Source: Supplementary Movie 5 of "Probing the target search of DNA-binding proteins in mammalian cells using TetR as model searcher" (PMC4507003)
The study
The authors use the bacterial DNA-binding protein TetR as a model searcher in living human osteosarcoma (U2OS) cells. Its specific sites (tetO) are inserted as a repeated array at one genomic locus, the target. They ask how single molecules move and bind in the nucleus.

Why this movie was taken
Most tracking used dye-labelled TetR injected into the nucleus. Here the cells themselves make TetR fused to Dendra2, a protein that light converts from green to red, so that single molecules can be tracked by sptPALM as a check. Top: GFP channel (green) and RFP channel (grey), each with a white arrowhead, probably at the target locus, and a larger grey view, probably also the RFP channel. Bottom: nine numbered grey panels, probably enlarged regions or successive images; the text does not say. Fast molecules can appear as blurs rather than sharp spots. Top scale bar 12 µm; the lower bar has no printed value. Cell line (probably U2OS 2-6-3) and frame interval are not stated for this movie.

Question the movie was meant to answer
Where do single TetR-Dendra2 molecules appear, and how do they move or stay in place?

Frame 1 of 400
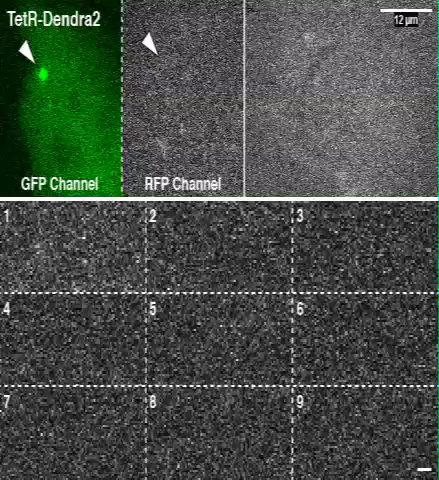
These human osteosarcoma cells make TetR fused to Dendra2, a bacterial repressor with no natural job in the nucleus. TetR is known to bind tetO as a dimer, very tightly, but it also touches unrelated DNA weakly and briefly. A searcher should therefore alternate between free diffusion and short nonspecific stops until it meets the one inserted tetO array. Sparse photoconversion of Dendra2 lets single molecules be followed within this crowded pool: a slow or bound molecule should form a sharp spot, whereas a fast one smears during the exposure.

At the start, unconverted TetR-Dendra2 has already occupied the array, forming one compact bright focus near the edge of what is probably the nucleus. Many more molecules fill the surrounding space as a diffuse pool, which could be free, nonspecifically bound or rapidly exchanging; one image cannot separate these. A darker patch within the pool may be a nucleolus that holds less TetR. Few converted molecules are detectable: the RFP channel shows only faint haze and weak patches, with no clear focus at the arrowhead, and the numbered panels show no convincing single molecule above noise. The absence of a converted focus need not mean an empty array, because most of the bound TetR is probably still unconverted.

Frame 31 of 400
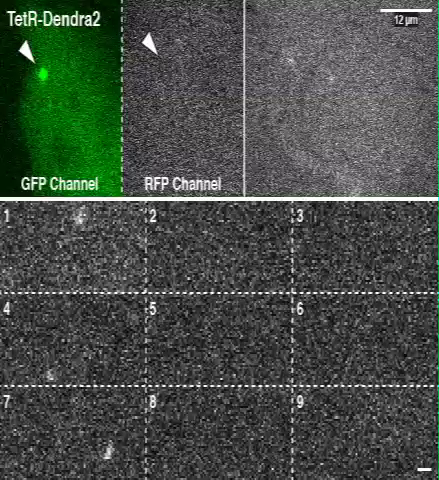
Individual converted TetR-Dendra2 molecules are now detectable, and most stay visible in one place only briefly. Sharp or slightly spread spots appear at scattered sites in several numbered panels, three of them in the current frame, and most last only a few frames. Compact spots fit molecules slowed or held during the exposure, probably on nonspecific DNA. A vertical smear in panel 1 around frame 11 fits a faster one. In panel 1, a spot is seen in nearly every frame from 16 to 22, wandering around a small area, then is gone by 23. This is more like one locally confined molecule than two separate visits, and its loss could be unbinding, leaving focus, blinking or bleaching. The longest stop is in panel 7: a faint spot near the upper border stays almost in place from about frame 14 to 29, as expected for a molecule held on DNA or on something equally immobile.

No converted focus builds up at the arrowhead, so binding at the array remains unseen in this channel. The GFP view looks unchanged down to its noise and is probably a still reference, so its steady focus cannot report how long TetR stays bound.

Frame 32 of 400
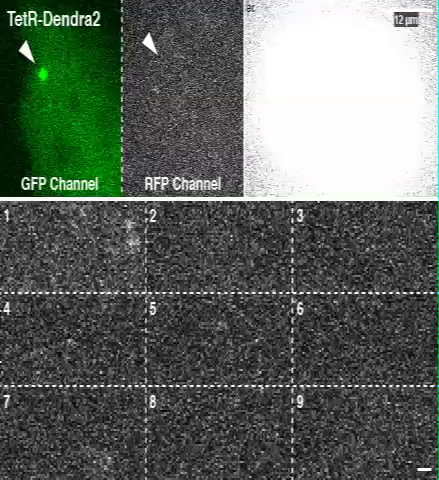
The cell in the larger view probably receives a pulse of photoconverting light here, which would switch a fresh fraction of its TetR-Dendra2 into the trackable form. That view saturates in a single frame across a broad central area that fades outward, too sudden for TetR to be made, imported or recruited. The glare could come from many newly converted molecules, from pulse light reaching the camera, or from both, and one frame cannot separate them; converted protein should fade slowly, whereas stray light should vanish with the pulse. Either way it hides the spots seen there one frame earlier.

The numbered panels do not flash, so they are probably not simultaneous crops of that view. In them, the compact spots in panels 1, 4 and 7 are gone. Panel 1 now has a diffuse patch elsewhere, and panel 7 a faint blur near the earlier spot. These blurs fit TetR moving during the exposure, perhaps after release from nonspecific DNA, but different molecules, bleaching or blinking could explain the change. No converted focus appears at the array.

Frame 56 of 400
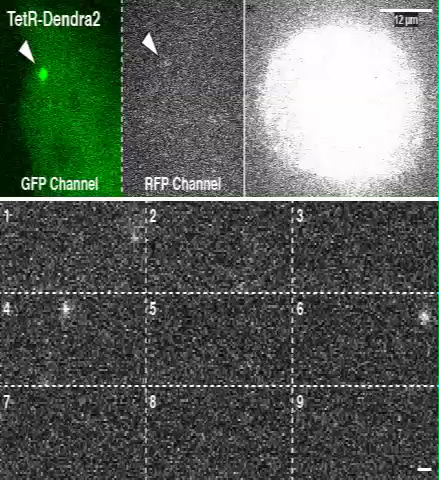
Converted TetR-Dendra2 molecules now look like searchers that keep moving, stopping only briefly. In panel 8 a compact spot holds still at frames 35 to 36, spreads at 37, hovers at a second place from 40 to 45, then jumps to a third by 46. There it becomes sharpest and brightest at 47 and lingers to 51 before turning back and vanishing after 53. This fits one molecule alternating between diffusion and short nonspecific DNA contacts, although a second molecule could have replaced the first while it was undetectable at 38 and 39. In panel 6 a spot wanders through almost every frame from 38 to 57. The molecule near the edge of panel 1 stays in a smaller area from 47 to 56, sharpening and smearing, so it may be partly confined.

In the larger view, saturation shrinks slowly from the rim over 24 frames. A flash of stray light would have cleared at once, so the glare is probably a large converted TetR population that imaging light is bleaching. Exit from the nucleus is less likely.

A faint RFP patch appears beside the arrowhead at frame 56, where the array should lie, just as the haze across that view begins to rise. Photoconversion is probably starting there, but one weak appearance does not establish binding.

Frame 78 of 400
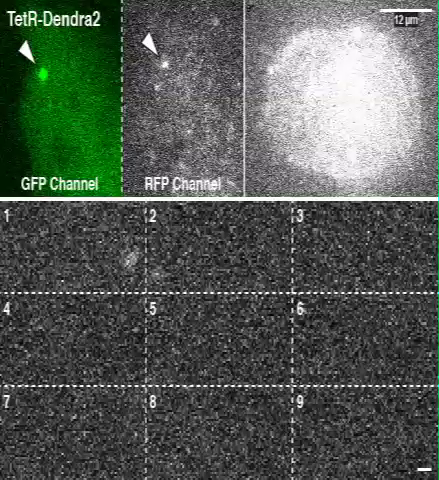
Converted TetR-Dendra2 now marks the tetO array, and it stays there while molecules elsewhere come and go. In the RFP channel the haze starts to rise at frame 56, and by 57 a compact focus and a wider nuclear haze are fully present, too abruptly for new protein synthesis. A photoconversion pulse at frames 56 to 57 probably switched TetR already sitting on the array along with the surrounding pool. The focus holds its place beside the arrowhead, matching the GFP focus, through frame 78, while the haze loses more than a third of its rise. The pool is probably bleaching, and its mobile molecules may also spread beyond the converted region. This supports specific binding, although exchange among many tetO sites could also maintain the focus.

Off target, TetR remains mobile: in panel 8 a spot lingers near one place from frame 62 to 65, moves steadily away to 69, turns back by 72 and is gone at 73, consistent with one diffusing molecule. In panel 1, a broad blur at 78 belongs to a spot that recurs nearby from 75 to 80, suggesting slow or confined movement.

The larger view keeps dimming, and spots emerge near its rim as the crowded fluorescence falls.

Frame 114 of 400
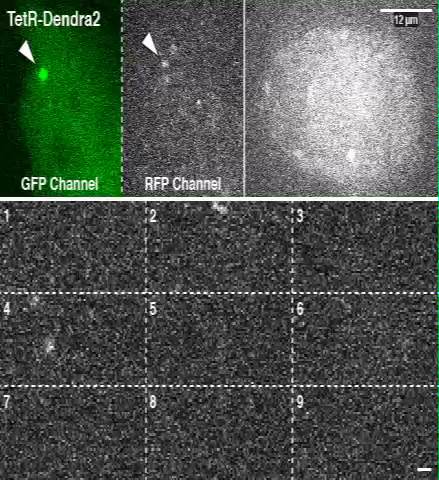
Converted TetR-Dendra2 remains at the tetO array while the mobile population keeps turning over. In the RFP channel the focus beside the arrowhead keeps its place, but by 114 it has dimmed to little more than the brightness of a few scattered spots nearby. The nuclear haze has fallen further: about four-fifths of its rise is gone, against roughly a quarter for the focus, whose early brightness was partly clipped. Converted molecules at the array are probably being bleached or exchanged for unconverted TetR; the loss of brightness does not show that the array has emptied.

In the larger view the nuclear fluorescence keeps falling, and one compact focus near the lower rim becomes clear from about frame 90 and stays in place. It is probably a second immobile TetR cluster, perhaps that nucleus's own tetO array, previously hidden by the crowded pool.

Panel 2 shows search and stop in turn. One spot crosses the panel in steps from frame 101 to 106, then holds almost still, compact and bright, until 108, and has left by 109. This fits one molecule diffusing and then held for a few frames on nonspecific DNA. In panel 4, a spot near the upper border stays almost in place from 109 to 114 while another wanders below it. Bleaching and blinking also shorten these appearances.

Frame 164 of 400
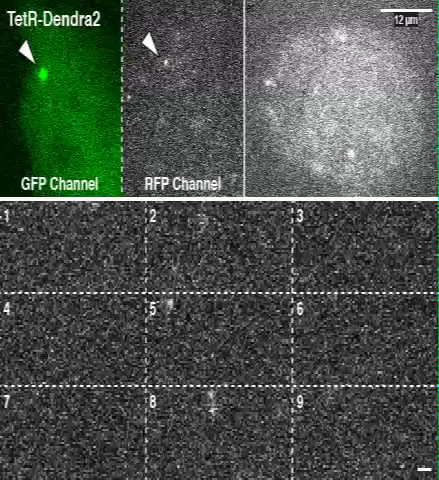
Converted TetR-Dendra2 keeps marking the tetO array while off-target molecules continue to turn over. The RFP focus beside the arrowhead stays in place through 164, but it loses roughly a further third of its contrast, mostly after about frame 145. Bleaching of the remaining converted molecules, or their exchange for unconverted TetR, would both do this; brightness alone cannot separate these.

In the larger view, bleaching has probably thinned the converted pool enough for more spots to stand out. Most change position between samples, whereas the focus near the lower rim flickers but stays put, strengthening the case for an immobile cluster there.

Persistence alone does not prove tetO binding: in the RFP channel another spot is present from about frame 123 near the outer edge of the view, but apparently outside the nucleus. It wanders back and forth, so it is probably a cytoplasmic particle rather than a searcher on DNA.

The numbered panels alternate between isolated spots and emptiness, as at 131 and 156. In panel 8, a compact spot sits at the lower border from 144 to 147 and is there again at 163, so a molecule may be held just at or beyond that edge. The elongated signal at 164 follows a single spot at 163, so it is more likely one molecule moving during the exposure than two neighbours.

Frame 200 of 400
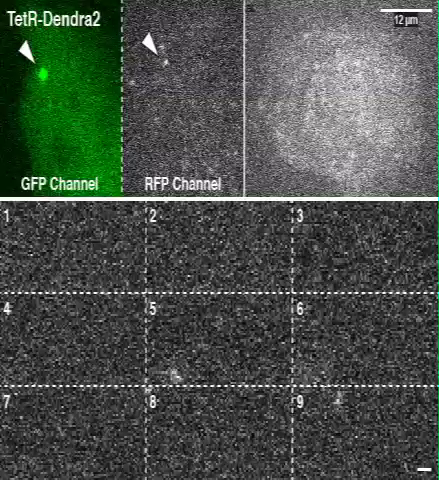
Off-target TetR continues to move along without settling, while the tetO array holds its bound molecules. In panel 5, a spot follows a winding path from frame 161 to 176: it stays near one place until 165, pauses briefly around 166 to 168 and at 173 to 174, and takes long steps between. It makes a net advance across the panel, is compact and bright at 169 to 170 while still moving, then blurs and is lost after 176. This fits one molecule alternating between diffusion and nonspecific stops, although replacement remains possible. In panel 8, the elongated signal continues as a moving spot, a second molecule travels beside it from 166, and one leaves across the upper border by 175. After near silence at 188 and 194, new spots appear in panels 5 and 9, probably fresh arrivals or newly converted molecules.

The weak RFP focus beside the arrowhead fluctuates but keeps its place through 200, at about half its brightness after the first pulse, as expected if few converted molecules remain bound there. In the larger view, the cluster near the lower rim persists; its fainter look at 200 is within its usual frame-to-frame flicker.

The recurring RFP spot near the view's edge wanders back and forth before fading after about 197, so it is more likely a cytoplasmic particle than DNA-bound TetR.

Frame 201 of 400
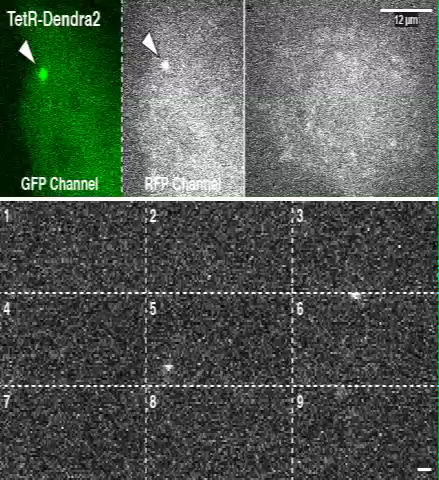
A second burst of photoconversion probably reveals that the tetO array is still well stocked with TetR. Within one frame, the RFP focus beside the arrowhead becomes much brighter in place, while haze spreads across the area that matches the nucleus in the GFP view. One frame is probably too short for the array to recruit that many molecules, so light most likely converted TetR already bound there together with the surrounding pool. This favours bleaching, rather than emptying of the array, as the main cause of the earlier dimming, although refilling in between is possible. The jump is larger than the first one at 56 to 57 and its image is not a copy of that onset, so it is not simply a replay.

The larger view does not brighten, so it is probably a separate recording; spots stand out as its haze thins.

Off target, panel 5's blur becomes a compact spot slightly displaced, consistent with a molecule slowing on nonspecific DNA. Panel 9's spot is almost lost in the noise, and a new spot enters at the upper border of panel 6.

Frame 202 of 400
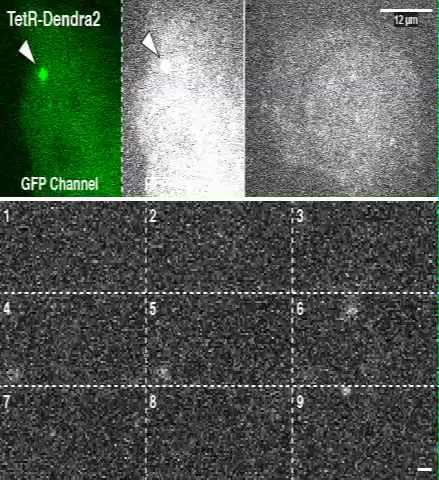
Converted TetR-Dendra2 now fills most of the nucleus: the burst was still building at frame 201 and peaks here. In the RFP channel, the area matching the GFP nucleus saturates, with the array barely standing out beside the arrowhead. The whole pool rises together, which fits photoconversion of TetR already present rather than import or recruitment, although pulse light reaching the camera may add to the glare. Many converted molecules must lie off the array, but saturation prevents comparing bound with diffuse TetR and cannot test how well stocked the array is.

Off target, molecules seem to switch mobility between consecutive frames. The spot at the upper border of panel 6 becomes a broader patch further into the panel, and panel 5's compact spot spreads and shifts slightly, as if both molecules sped up. In panel 9 a compact spot appears at the upper border, fitting a molecule slowing or entering there, perhaps on nonspecific DNA. A faint patch also appears in panel 4.

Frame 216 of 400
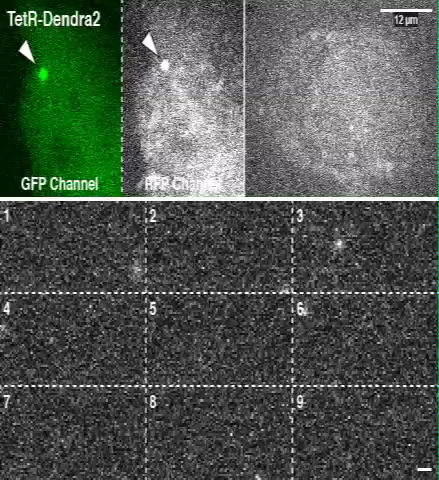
Converted TetR-Dendra2 is being lost faster from the nuclear pool than from the tetO array, so the array stands out again. The RFP haze falls steeply in one step between frames 202 and 203, then slowly through 216, while the focus beside the arrowhead stays bright and in place. The single-frame step suggests that transient pulse light caused much of the saturation at 202; the slow phase is the converted protein. Bleaching probably thins both populations, but the clipped focus could hide its own losses. As the haze clears, a darker patch matches the one in GFP, supporting a nucleolus that holds less TetR.

Panel 8 provides the clearest off-array stop so far: a bright compact spot enters from the lower border at 204, holds nearly still from 206 to 213, then sits at the border again from 214. A spot was seen at this border in earlier frames too, so one molecule may be held at nearly the same place, or the site may be visited repeatedly. Panel 6's recurring spots change position and shape from frame to frame, fitting continued searching, possibly by several molecules. In panel 3 a spot travels across from 211 to 216, and at 216 panel 1 has a blur.

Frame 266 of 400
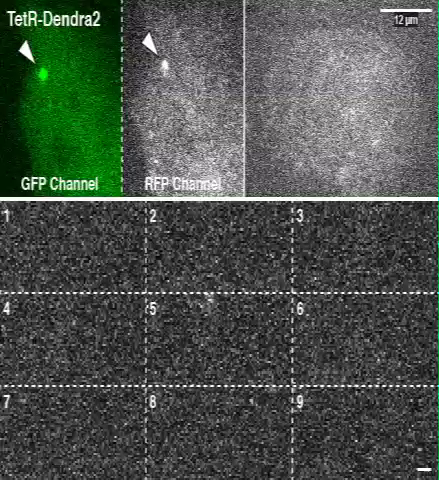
The tetO array retains converted TetR-Dendra2 as the surrounding pool fades. The nuclear haze in the RFP channel thins gradually through 266, while the focus beside the arrowhead keeps its place and its contrast. Part of the focus is still at the top of the display range, so slow losses there could go unseen. A one-frame brightening at 259 is an exact repeat of the image at 201, an editing error rather than another pulse.

Off the array, a molecule near panel 8's lower border recurs almost in place through 232 and again, slightly displaced, from 238 to 242, then is missing by 249. It probably stayed confined, perhaps by rebinding nearby, although successive visitors could look similar. In panel 4, a patch at 241 and 242 disappears, and another spot close by wanders slowly from 248 to 254 and further along by 257; this fits slowed, locally confined movement, but the gap leaves open whether it is the same molecule. In panel 6, spots seen in most frames from 231 to 246 change place and shape, suggesting faster searching.

In the larger view, the cluster near the lower rim is still at its old place. It nearly vanishes at 248 and 249 but is bright again from 252 and is faint at 266, so the gap was a fluctuation in focus or emission rather than loss of the cluster.

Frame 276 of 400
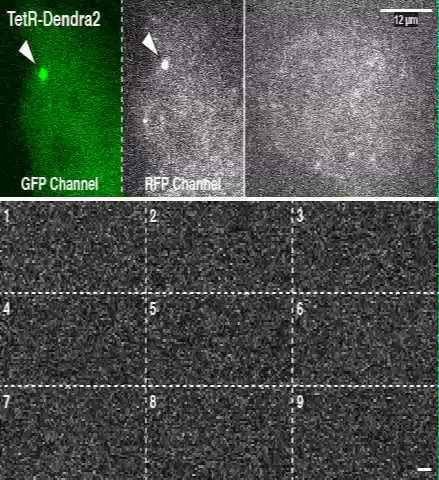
Converted TetR-Dendra2 remains concentrated at the tetO array, while molecules off the array linger for at most a few frames before vanishing. The RFP focus beside the arrowhead is present in every frame and is compact and bright at 276; its small frame-to-frame changes are no more than noise, blinking, focal shifts or exchange among tetO sites could produce.

In panel 5, a patch at 266 is displaced and blurred at 267, and is gone by 269, fitting a moving molecule. Another appears there at 272, is a bright compact spot at 273 but only a faint blur nearby at 274, and is near the upper border at 275, as if it sped up after a brief nonspecific stop; bleaching of one molecule is also possible. Broad patches in panel 6 (271 to 273) and panel 1 (273 to 274) shift, suggesting diffusion rather than firm binding. By 276 no panel holds a convincing molecule, whereas a compact spot has appeared near the nuclear edge in the RFP channel.

In the larger view, the cluster near the lower rim is weak but still in place.

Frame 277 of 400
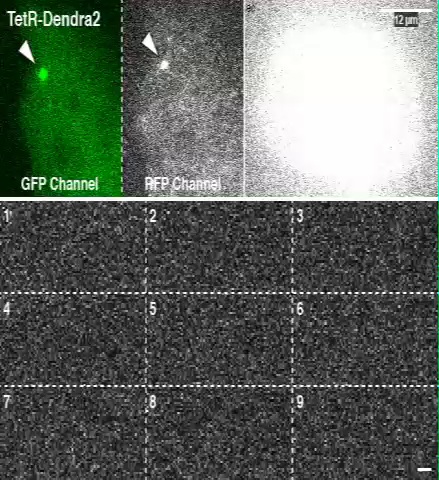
The larger view's nucleus probably still holds a big reserve of unconverted TetR-Dendra2, and a new photoconversion pulse has just switched much of it on. The thin haze and few spots of frame 276 give way in one frame to saturation over roughly the same broad area, far too fast for synthesis or import to supply the protein. If so, the long fading after frame 32 mainly reflected bleaching of converted molecules, not TetR leaving the nucleus. Direct pulse light could add to this first bright frame, so only a slow decay afterwards would show that converted protein carries the signal. The saturation hides any bound molecules there, including the cluster near the lower rim.

The RFP channel does not brighten, supporting separate recordings, and its tetO focus stays beside the arrowhead. The compact spot near that nucleus's edge becomes only a faint, broader patch, fitting a molecule that sped up after a brief stop, though bleaching or blinking is possible. The numbered panels still show no convincing molecule.

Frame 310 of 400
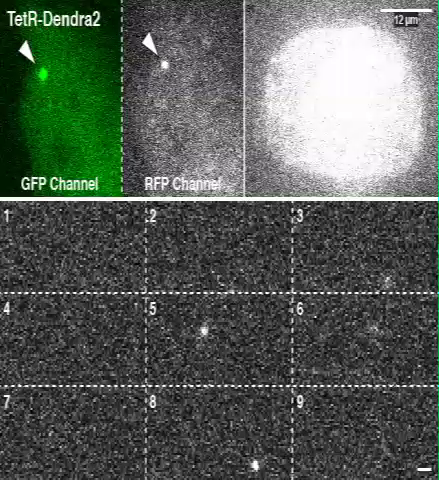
The glare in the larger view now fades slowly, supporting a large nuclear pool of newly converted TetR-Dendra2 that is gradually bleached. Saturation recedes first from the nuclear periphery while the centre stays bright through 310, much as it did after frame 32. A direct pulse of light should have cleared at once. Most molecules there remain too crowded to follow.

In the RFP channel, TetR stays concentrated at the tetO array beside the arrowhead while the haze thins, with little further change.

Off the array, searchers turn over: panel 1's spot at 288 is gone by 293, when several spots appear in panels 4, 5 and 9. In panel 7, one spot stays in a small area from 295 to 299 while a brighter one sits at the upper border until 298. The single-molecule recordings end at frame 300. From 301 the panels show one still image, a copy of frame 211, so the compact spots in panels 5 and 8 are not molecules staying bound.

Across the 300 frames, all nine panels share the same faint stationary background pattern, so they are probably successive recordings of one nuclear region played together. Panel 1 alone began with a haze that faded, as expected if it came soonest after photoconversion.

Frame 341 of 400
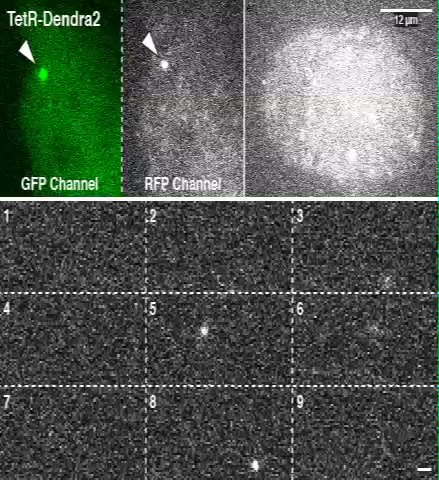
In the larger view's nucleus, a compact TetR-Dendra2 cluster near the lower rim stands out again as the crowded pool around it fades. Saturation breaks up steadily, and from about frame 325 to 341 the focus holds its place while gaining contrast, because mobile molecules fade around a site where TetR is concentrated, perhaps that nucleus's own tetO array. It lies at the same place as the cluster seen before the flash at 277, so TetR has stayed gathered there throughout, and the pulse only hid it. The noise differs from the first cycle, so this is a fresh observation of the site rather than a replay. It emerges about as long after the flash as it did the first time, as expected if the pool is converted to a similar level and fades at a similar rate.

Smaller spots near the nuclear edge change place between samples, fitting brief nonspecific stops or replacement by other molecules.

In the RFP channel, the tetO focus beside the arrowhead persists with no clear further loss. The numbered panels are a still image, so their unmoving spots say nothing about how long TetR stays bound.

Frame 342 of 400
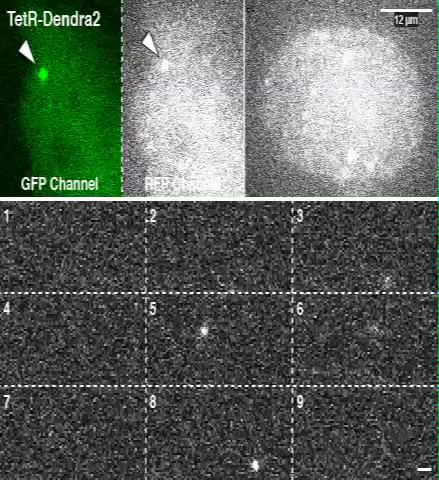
The RFP-channel nucleus probably still holds a large unconverted reserve of TetR-Dendra2, part of which has just been switched on by a third burst of photoconversion. Within one frame, thin haze becomes near-saturation over most of the area matching the GFP nucleus, too fast for synthesis or import. The tetO focus stays beside the arrowhead but barely stands out, because the surrounding pool has brightened so much; this shows lost contrast, not release from the array. Some pulse light may add to the glare.

The spacing suggests a schedule: this jump follows the one at 201 to 202 by about 140 frames, much like the gap from the onset at 56 to 57. The images are not copies of the earlier cycle, so regular conversion pulses are the likely cause. The jump is nearly as large as the second one, which suggests that the reserve has not been greatly depleted.

In the larger view, which does not brighten, the lower focus holds its place while compact spots appear near it and higher in the nucleus, probably briefly slowed TetR. The numbered panels remain frozen.

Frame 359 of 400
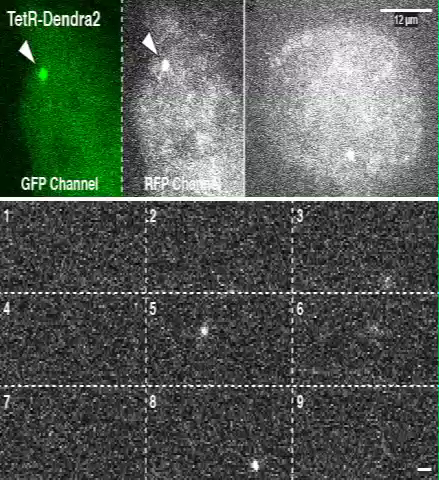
Converted TetR-Dendra2 again fades faster from the nuclear pool than from the tetO array. In the RFP channel the haze peaks at frame 343, drops sharply in one frame to 344, then thins slowly through 359, while the focus beside the arrowhead stays bright and in place. As after frame 202, the steep step suggests that transient pulse light added to the glare, and the slow phase is probably bleaching, perhaps with mobile molecules spreading out of the converted region. The darker, probably nucleolar patch emerges again in the same place. The decay closely matches the earlier one but its images are new, so it is a second, independent sign that the array holds TetR while the pool fades; clipping of the focus still limits how much it can show.

In the larger view, a compact spot stands out well inside the nucleus from about 352, stays nearly in place with similar brightness to 356, and has gone by 357. This fits one molecule held briefly on nonspecific DNA, then released or bleached. The cluster near the lower rim persists throughout, as expected for a site where many TetR molecules gather. The numbered panels remain frozen.

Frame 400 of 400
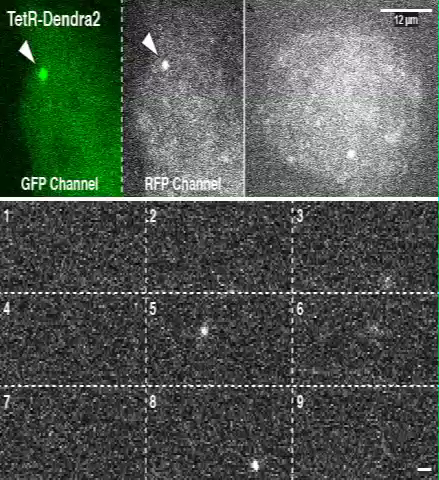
TetR-Dendra2 ends the movie as two populations: one held at the tetO array and one still passing through the rest of the nucleus. In the RFP channel the haze thins gradually through frame 400, probably by bleaching, while the focus beside the arrowhead stays compact and in place. Scattered spots elsewhere, such as one mid-nucleus at 379 and a broader one lower down at 400, do not clearly persist in place, fitting brief nonspecific stops or replacement by other molecules.

In the larger view, the cluster near the lower rim keeps its place and its contrast through 400, flickering only by amounts expected from noise while the haze around it continues to fall. TetR therefore stays concentrated there, but this steadiness cannot separate long-bound molecules from exchange with others. Fainter patches flank it at 400, but none has its persistence.

The numbered panels remain frozen. Overall, TetR collects stably at its array, but how long each molecule stays there cannot be read from these many-molecule foci.

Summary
TetR-Dendra2 searches the nucleus by diffusing and briefly stopping, probably on nonspecific DNA, and collects at its tetO array. Unconverted protein already marked the array at frame 1. Light did not create this focus; it made part of the existing TetR population trackable.

The converted RFP focus appeared beside the arrowhead at frames 56 to 57 with a nuclear haze. The haze lost about four-fifths of its rise by 114 and the focus only about a quarter; the focus then fell to about half by 165 to 200, always in place. Bursts at 201 to 202 and 342 to 343 brightened the nucleus again, too fast for synthesis or import. After each, the haze faded, probably by bleaching, while the array stood out with steady contrast to the end, though partly clipped. The larger view, probably a separate recording, flared at 32 and 277 and faded slowly, exposing a persistent cluster near its lower rim.

The noise differs between cycles, so these are fresh conversion pulses, not replays. Two edits are not biology: the RFP image at 259 repeats 201, and from 301 the numbered panels show a still copy of frame 211. The nine panels share one background pattern, so they are probably successive recordings of one nuclear region.

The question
The movie answers this partly. Single converted molecules probably appear at scattered nuclear sites, and most move or vanish within a few frames. In panel 2 a spot crosses in steps from 101 to 106 and holds still to 108; panel 5's winds across from 161 to 176 with short pauses. Some stop longer: panel 7 has a faint spot almost in place from 14 to 29, and panel 8 one nearly still from 206 to 213, seen again near the same border to 242. TetR also stays at the array in the RFP channel (57 to 400), but that focus probably contains several molecules. Individual binding times remain unresolved because the frame interval is unknown, molecules leave the view, and bleaching or blinking mimics release.

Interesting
A second persistent cluster lies near the lower rim of the larger view's nucleus (about 90 to 276, and 325 to 400, always at the same place and hidden only by glare). It could be that nucleus's own tetO array, but an unrelated aggregate is possible; I am fairly confident it is immobile. DNA FISH for tetO, or doxycycline, which releases TetR from tetO, would test this.

Focus and pool should bleach alike under the same light, yet the haze fades faster than the RFP focus (57 to 200). Converted TetR from the pool may keep exchanging into the array, or mobile molecules may spread out of the converted region; early clipping of the focus also contributes, so confidence is low. FRAP, or converting only the array or only the surrounding pool, would measure exchange.

Panel 8's lower site holds a spot repeatedly from 144 to 242, but the other panels, probably the same region at other times, almost never show one there. It is therefore probably a temporary stop, not a permanent trap. Longer tracking with a dimmer exposure would test this.

A darker nuclear patch recurs in GFP and, as haze clears, in the RFP channel (after 202 and 342). It may be a nucleolus holding less TetR, which would narrow the searched volume. I am fairly confident of the depletion, less so of its identity. A nucleolar marker such as fibrillarin, with single-molecule tracking across its border, would distinguish exclusion from weak retention.

